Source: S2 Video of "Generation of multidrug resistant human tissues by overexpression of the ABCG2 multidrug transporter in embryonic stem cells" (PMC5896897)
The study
The authors use the Sleeping Beauty transposon to make HUES9 human embryonic stem cells that stably express GFP-tagged ABCG2, a multidrug transporter, from a CAG promoter. They compare these cells with parental HUES9 cells as stem cells, after differentiation, and under toxic drugs.

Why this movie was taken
It shows cardiomyocytes derived from parental HUES9 cells (no GFP-ABCG2 transgene), the comparison for a companion movie of cells expressing the GFP-ABCG2-R482G variant. Cells were differentiated spontaneously through embryoid bodies (6 days), then plated on gelatin; cardiomyocyte areas were isolated mechanically and re-plated for later tests. It is not stated whether this field was filmed before or after re-plating. No drug treatment is mentioned for the movie. Single greyscale panel, apparently transmitted light; no fluorescent marker is mentioned. No labels, clock or scale bar; the frame interval, real duration, day of differentiation and magnification are not given.

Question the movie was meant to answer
What contractile activity, if any, do the cardiomyocytes from parental cells show, where in the field, and with what timing?

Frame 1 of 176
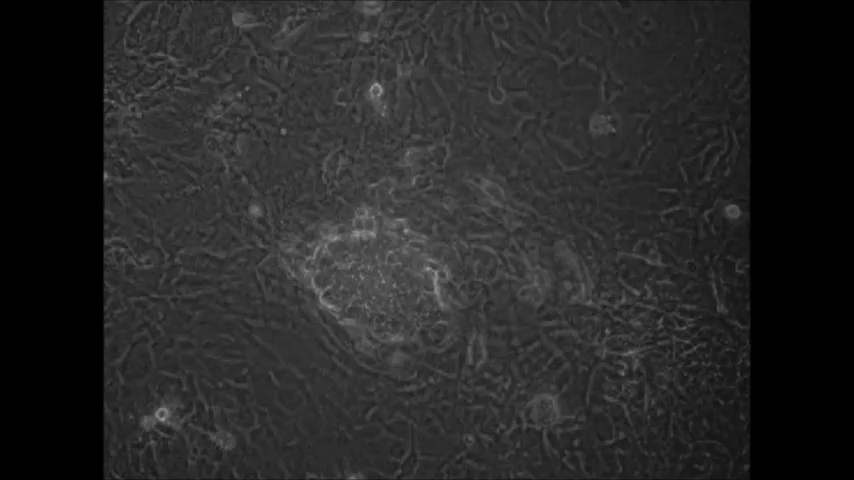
The culture is a mixed outgrowth of human embryonic stem cells that differentiated without imposed direction, so cardiomyocytes probably share the dish with fibroblast-like and other non-cardiac cells. In the middle, cells have piled into a compact, multilayered cluster with a granular core and a bright, refractile rim, and elongated cells wrap around its lower flank. Around it spreads a flatter sheet of spindly, interwoven cells, with a few rounded cells, possibly dead or loosely attached, on top. The cluster is the likeliest cardiac area, but no marker identifies it and contrast comes only from thickness and refraction.

In other stem-cell-derived cardiomyocytes, immature cells depolarise spontaneously, calcium enters through L-type channels and triggers further release from internal stores, and the sarcomeres shorten until calcium is pumped away. Gap junctions spread the excitation, so coupled cells beat together, while passive neighbours are merely tugged.

These parental cells lack the GFP-ABCG2 transgene, so they set the baseline for asking whether transporter expression leaves cardiac function intact. The test is whether the tissue shortens and relaxes repeatedly, where that starts and how regularly. One still frame cannot show whether the cluster is resting or contracted, so it serves as the reference position.

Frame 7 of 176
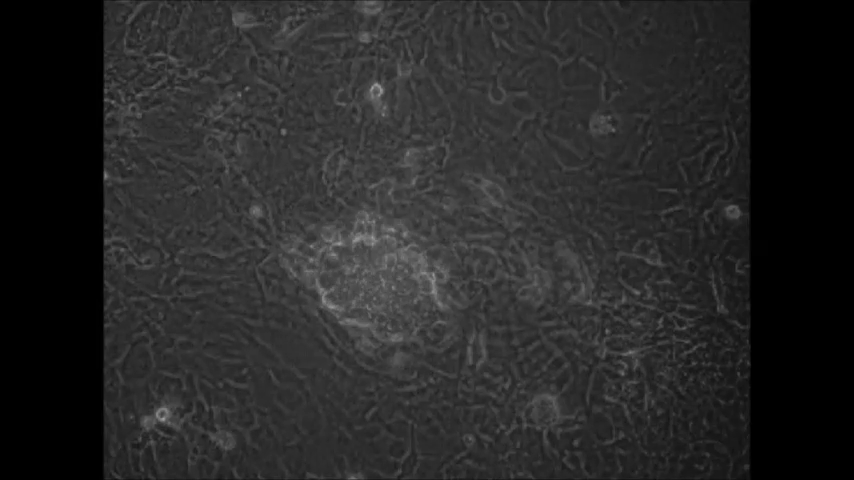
The cluster has now moved on its own, most likely the first contraction of a beat. It holds still through frame 4, then by frame 7 its upper and left rim has been drawn inward, the smooth bright upper edge has broken into a crumpled, granular border, and the upper right of the core looks denser. The lower edge barely shifts, and the surrounding sheet and loose rounded cells stay in place, so stage drift or a focus change across the whole field cannot explain it.

Shortening sarcomeres would pull the rim in and thicken the tissue, altering its refraction. The uneven displacement could mean that contractile cells lie mainly in the upper part, or that the lower flank is more firmly anchored by the elongated cells around it. The steady frames beforehand suggest that the reference position was the relaxed state. Relaxation and a second beat are still needed to show rhythmic activity.

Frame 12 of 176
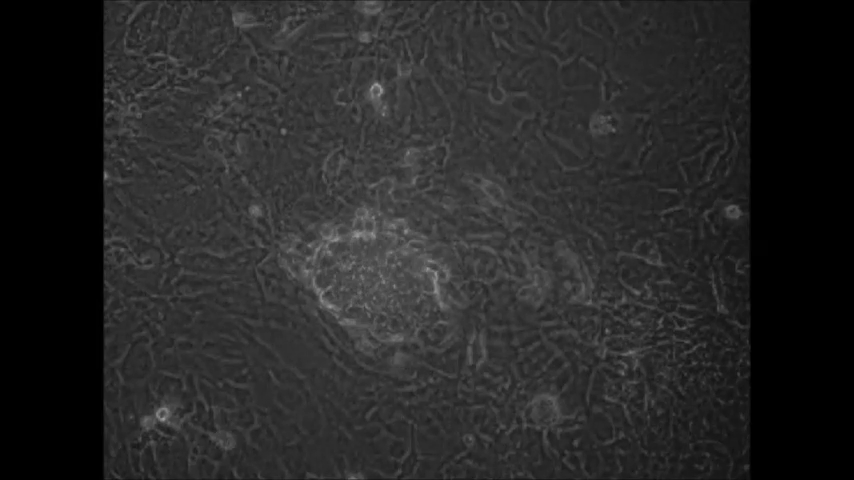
The cluster is now relaxing, the second half of its first beat. By frame 9 the upper and left rim has already given back a fifth to a third of its inward movement, and the right flank about half. By frame 12 the rim has moved most of the way out, the granular core has spread and the dense patch at its upper right has thinned, with about a fifth of the upper rim's movement still to recover. The lower edge and the surrounding sheet have barely moved, so the recoil retraces the inward pull over the same region.

This reversal supports muscle contraction over a lasting rearrangement such as cell migration or detachment. Underneath, calcium is probably being pumped back into internal stores and out of the cells, so cross-bridges release and the stretched matrix and neighbouring cells pull the tissue open again. The right flank opens ahead of the rest, perhaps because its cells relax sooner or are held by stiffer neighbours. Shortening was complete by the first view that showed it, whereas recovery spreads over several frames, so relaxation looks the slower phase. One cycle does not yet show rhythm; that needs a second contraction.

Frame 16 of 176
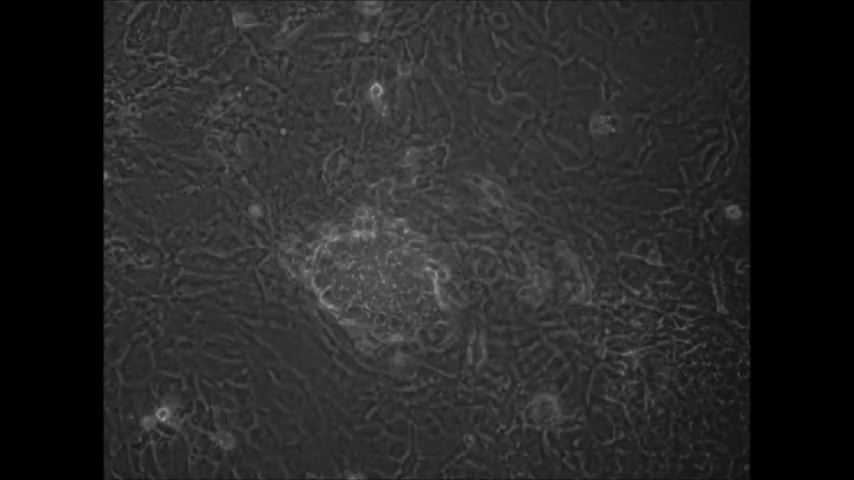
The cluster completes its relaxation and comes to rest between contractions. From frame 12 to 14 the rim creeps outward by the last fraction of its recoil, and by frame 16 it and the granular core have settled at their starting positions. The surrounding sheet is still throughout, and no second contraction has begun.

This slow tail followed by a pause fits a beat and then a diastolic interval rather than continuous twitching or a sustained contracture. Cytosolic calcium has probably fallen too low to keep the cross-bridges cycling. In other stem-cell-derived cardiomyocytes, the membrane drifts slowly towards threshold during such a pause, driven by pacemaker currents and calcium released from internal stores. That electrical build-up would not be visible here, so mechanical stillness does not mean the cells are electrically silent. The next contraction, if it comes, will give the first beat-to-beat interval, in frames only.

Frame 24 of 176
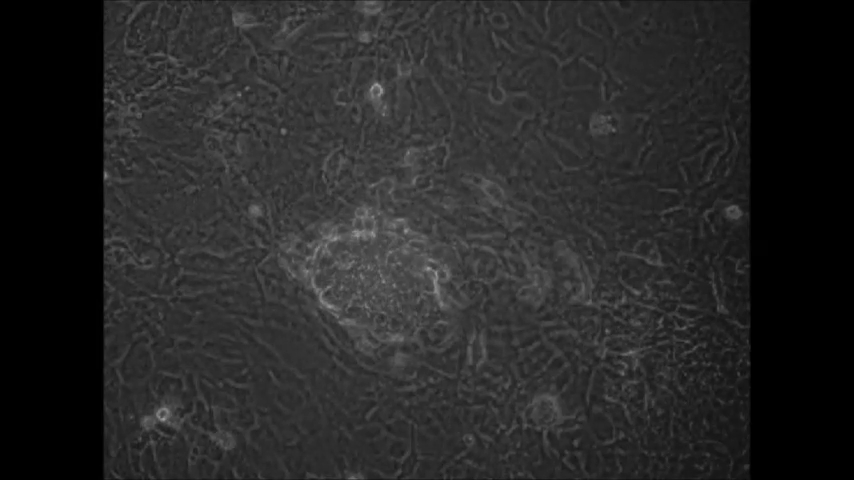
The cluster is still in its resting interval, with no second contraction. The rim, the granular core and the folded cells on its right flank keep their positions through frames 19, 21 and 24, and the surrounding sheet is just as still. A twitch like the first, which kept the tissue clearly shortened from about frame 7 to frame 11, does not occur anywhere in this stretch.

The pause now spans about 10 frames, from frame 14, already as long as the whole first contraction and relaxation, which ran from after frame 4 to about frame 14. The tissue therefore probably spends more time relaxed than shortened, if this is one cycle of a repeating beat. The stable rim also suggests that the tissue has settled at a steady resting length, with no slow recoil still under way. A slow pacemaker drift toward threshold probably sets this wait, but a single isolated twitch remains possible until another beat appears.

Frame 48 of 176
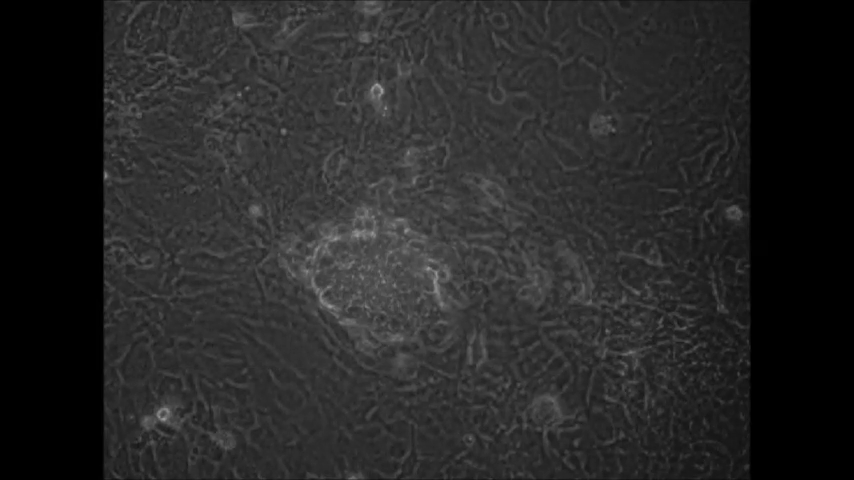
The cluster has contracted a second time and returned to rest, so the first twitch was not an isolated event. It is still relaxed at frame 28. By frame 31 the upper and left rim is pulled inward and the upper right of the core is dense and crumpled. By frame 36 it has almost fully re-lengthened, and it stays quiet from about frame 41 through frame 48.

The same region deforms in the same way and to nearly the same extent as before, while the surrounding sheet stays largely still. This suggests that the same coupled cardiomyocytes were recruited, probably by a spontaneous pacemaker impulse spreading through gap junctions, though the spread itself is not resolved. Full shortening first appears at frames 7 and 31, giving an interval of about 24 frames, to within two or three because the tissue position updates only that often. One interval cannot establish regularity.

The resting outline at frame 48 matches that at frame 24, so the recoil is essentially complete, with no visible residual shortening.

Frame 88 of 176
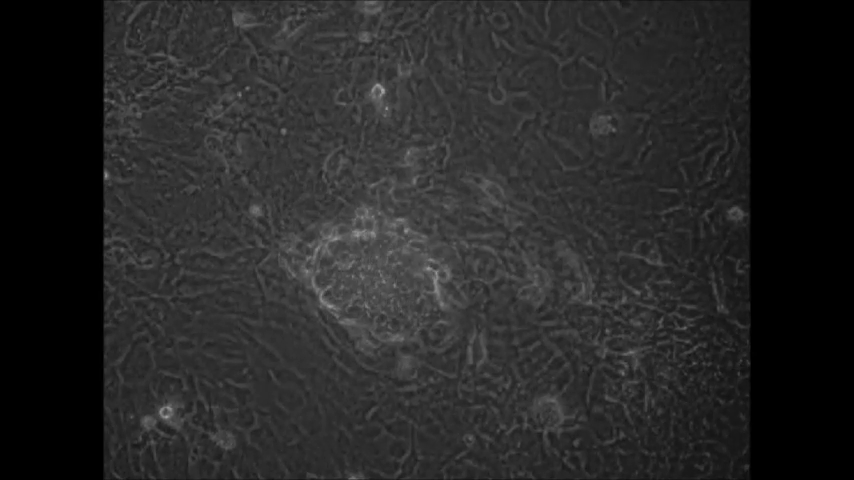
The cluster beats twice more in this stretch, so its contraction is now clearly repetitive. It is drawn in at frame 51, only a few frames into the new interval, stays shortened to about frame 55 and is almost open again by frame 58. After a rest it begins to tighten at frame 73, is fully drawn in at 75, has partly recoiled at 78 and is open at 80, then stays quiet to frame 88. Each twitch takes roughly 8 frames, so the tissue still spends most of the cycle relaxed.

These contractions come about 20 and then 24 frames after the one before, against 24 for the first interval. The small difference is close to the two or three frames within which each onset can be placed, so spacing is fairly steady so far, with no skipped beat.

The same upper region shortens, by about the same amount, and the resting outline matches frame 48, suggesting stable coupling and anchorage. A spontaneous pacemaker within the cluster probably triggers each calcium transient, and calcium removal then lets the sarcomeres re-lengthen fully. The surrounding sheet shows no beat of its own.

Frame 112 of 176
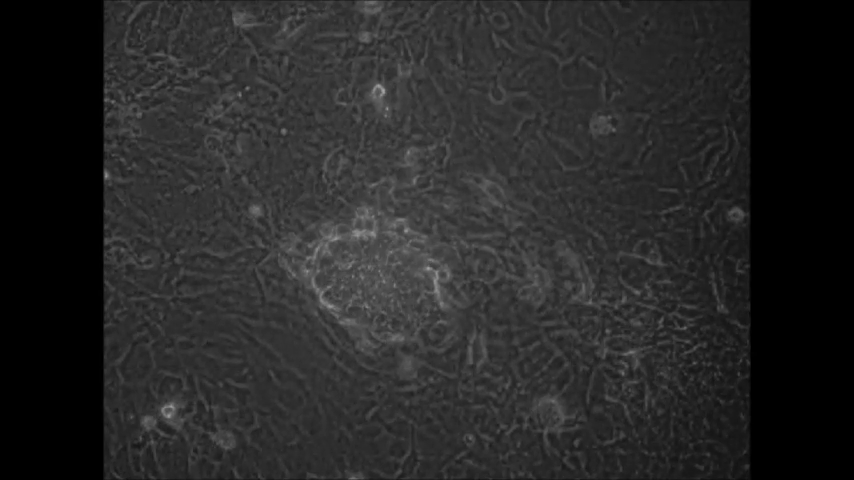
The cluster beats once more and returns to rest, and this beat comes early, so the rhythm looks mildly uneven. It is relaxed at frames 88 to 91. From frame 92 to 96 the upper rim is crumpled and the upper right of the core is dense, by 97 it has mostly opened and by frame 100 it has re-lengthened. It then stays quiet through frame 112.

This contraction follows the previous one by about 17 frames, the shortest interval so far against 20 to 24 before it. Timing its recoil instead of its onset still gives the shortest gap, about 18 frames, but the shift is only a few frames, not much more than the two or three within which a beat can be placed. Nor does this look like a lasting acceleration, because no new contraction appears in the 20 frames from 92 to 112.

In other recordings, human stem-cell-derived cardiomyocytes show beat-rate variability (PMC6773847), so the pacemaker here probably fires a little unevenly; competing pacemaker sites are another possibility. The same region shortens by a similar amount and recovers the same resting outline, so timing varies more obviously than contraction pattern.

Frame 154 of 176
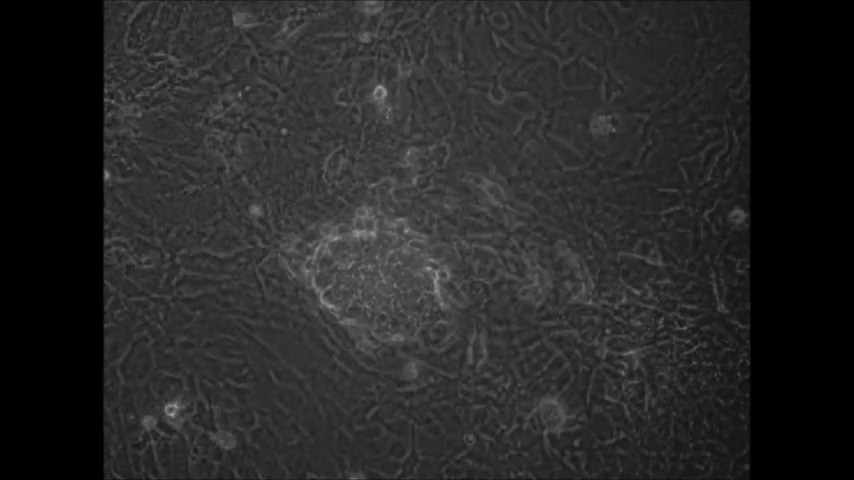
The cluster contracts and relaxes twice in this stretch, and both beats show fast shortening and slower re-lengthening. In the first it is at rest at frame 114, fully drawn in with a crumpled upper rim at 115, still about two-thirds shortened at 117 and nearly open at 119. In the second it is at rest to frame 136, about three-quarters drawn in at 137, fully so at 139 to 140, still about two-fifths shortened at 141 to 143, and back at rest by about 146, where it stays through 154.

This asymmetry fits rapid calcium release driving the sarcomeres, then slower calcium removal and cross-bridge detachment, with elastic recoil reopening the tissue. In both beats the right flank opens ahead of the upper and left parts, so relaxation is not uniform across the cluster.

The intervals are about 23 and 22 frames. After the early beat at frame 92 the cluster therefore returns at once to its usual spacing, with no longer compensating pause, as expected if that beat also restarted the pacemaker's cycle. The resting outline matches frame 112, so contraction is not visibly remodelling or detaching the cluster. Some rounded cells creep slowly across the still sheet, as loosely attached cells would.

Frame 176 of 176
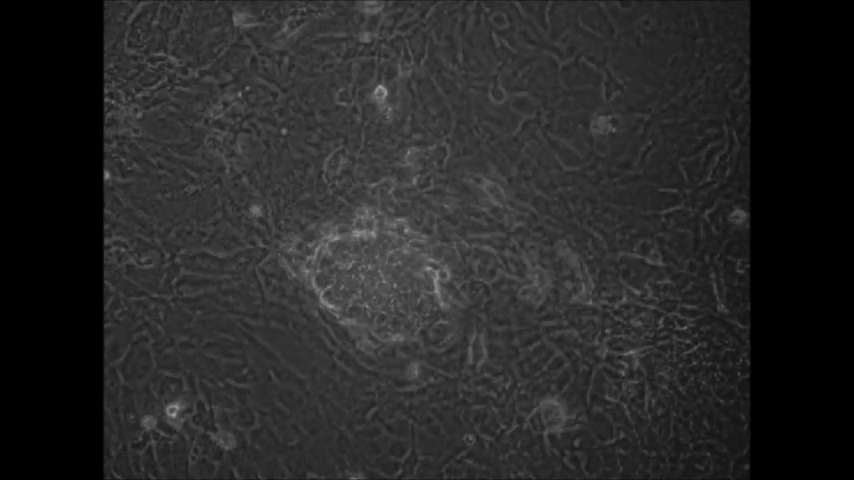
The cluster beats once more and ends the movie at rest. It is relaxed at frame 158. At 159 the upper and left rim is fully pulled inward and the upper core is crumpled; it is still mostly shortened at 161, largely reopened by 164, and from 168 to 176 it lies still at its frame 154 outline. The slower recoil again fits calcium removal and cross-bridge detachment lagging behind activation.

This contraction follows the last by about 22 frames, so the three intervals since the early beat at frame 92 are 23, 22 and 22. The rhythm is therefore fairly steady, with one clearly early beat and no pause long enough to suggest a skipped one. Probably a single impulse fired ahead of time there, or ordinary pacemaker jitter was sampled coarsely.

The parental tissue thus contracts spontaneously and repeatedly in one region and relaxes fully, while the surrounding sheet shows no beat of its own. Beats per minute cannot be derived without a frame interval.

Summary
The compact, multilayered cluster behaves as spontaneously beating cardiac tissue within a largely passive sheet. It contracts eight times, with shortened tissue first clearly seen at frames 7, 31, 51, 75, 92, 115, 137 and 159. Each time the upper and left rim moves inward, the right flank less so, and the upper core crumples; the cluster narrows by only about 4%, to a similar extent in every beat, and reopens to almost the same resting outline. Shortening takes one or two successive views, recoil several, and the cluster spends most of its time relaxed.

From other stem-cell-derived cardiomyocytes, pacemaker currents such as the funny current (PMC3477113) probably trigger calcium entry and release, gap junctions spread excitation, and calcium removal with elastic recoil re-lengthens the tissue. None of this was imaged. The surrounding sheet shows no beat of its own; cells bordering the cluster are only tugged slightly. Some rounded cells drift slowly.

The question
Largely answered. Parental cells contract spontaneously and repeatedly in the central cluster, mainly its upper and left part, and relax fully between beats. Without a marker, their cardiac identity rests on this behaviour.

The seven intervals are about 24, 20, 24, 17, 23, 22 and 22 frames, averaging about 22. No beat was skipped. The tissue position updates only every two or three frames, so most of this spread may be sampling; only the 17-frame interval stands out, and modestly. No beats per minute can be given. The companion GFP-ABCG2-R482G tissue also beats, seven times about 25 to 26 frames apart, but two single fields with unknown frame intervals cannot establish a difference in rate or regularity.

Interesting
First, the early beat at frame 92 is followed by intervals of 23, 22 and 22 frames with no compensating pause, as if it reset the pacemaker. Confidence is low because the shift is barely above the sampling step; faster imaging with calcium or voltage dye would test it.

Second, the cluster works unevenly. Its lower flank barely moves, and its right flank relaxes ahead of the rest in each of the six beats compared. Cardiomyocytes may be concentrated above, the elongated cells may anchor the lower flank, or calcium may be cleared sooner on the right. The asymmetry is clear, its cause uncertain; staining for cardiac troponin T and vimentin, alongside calcium and traction-force mapping, would separate these.

Third, several rounded cells drift in roughly the same direction, by up to about one cell width, while others nearby stay put. They move gradually with no consistent step at the beats, whereas a rounded cell beside the cluster is tugged at each beat and returns. Weak attachment and medium flow probably explain the drift better than migration or beating; confidence is moderate. Viability dye and a flow-controlled chamber would test it.

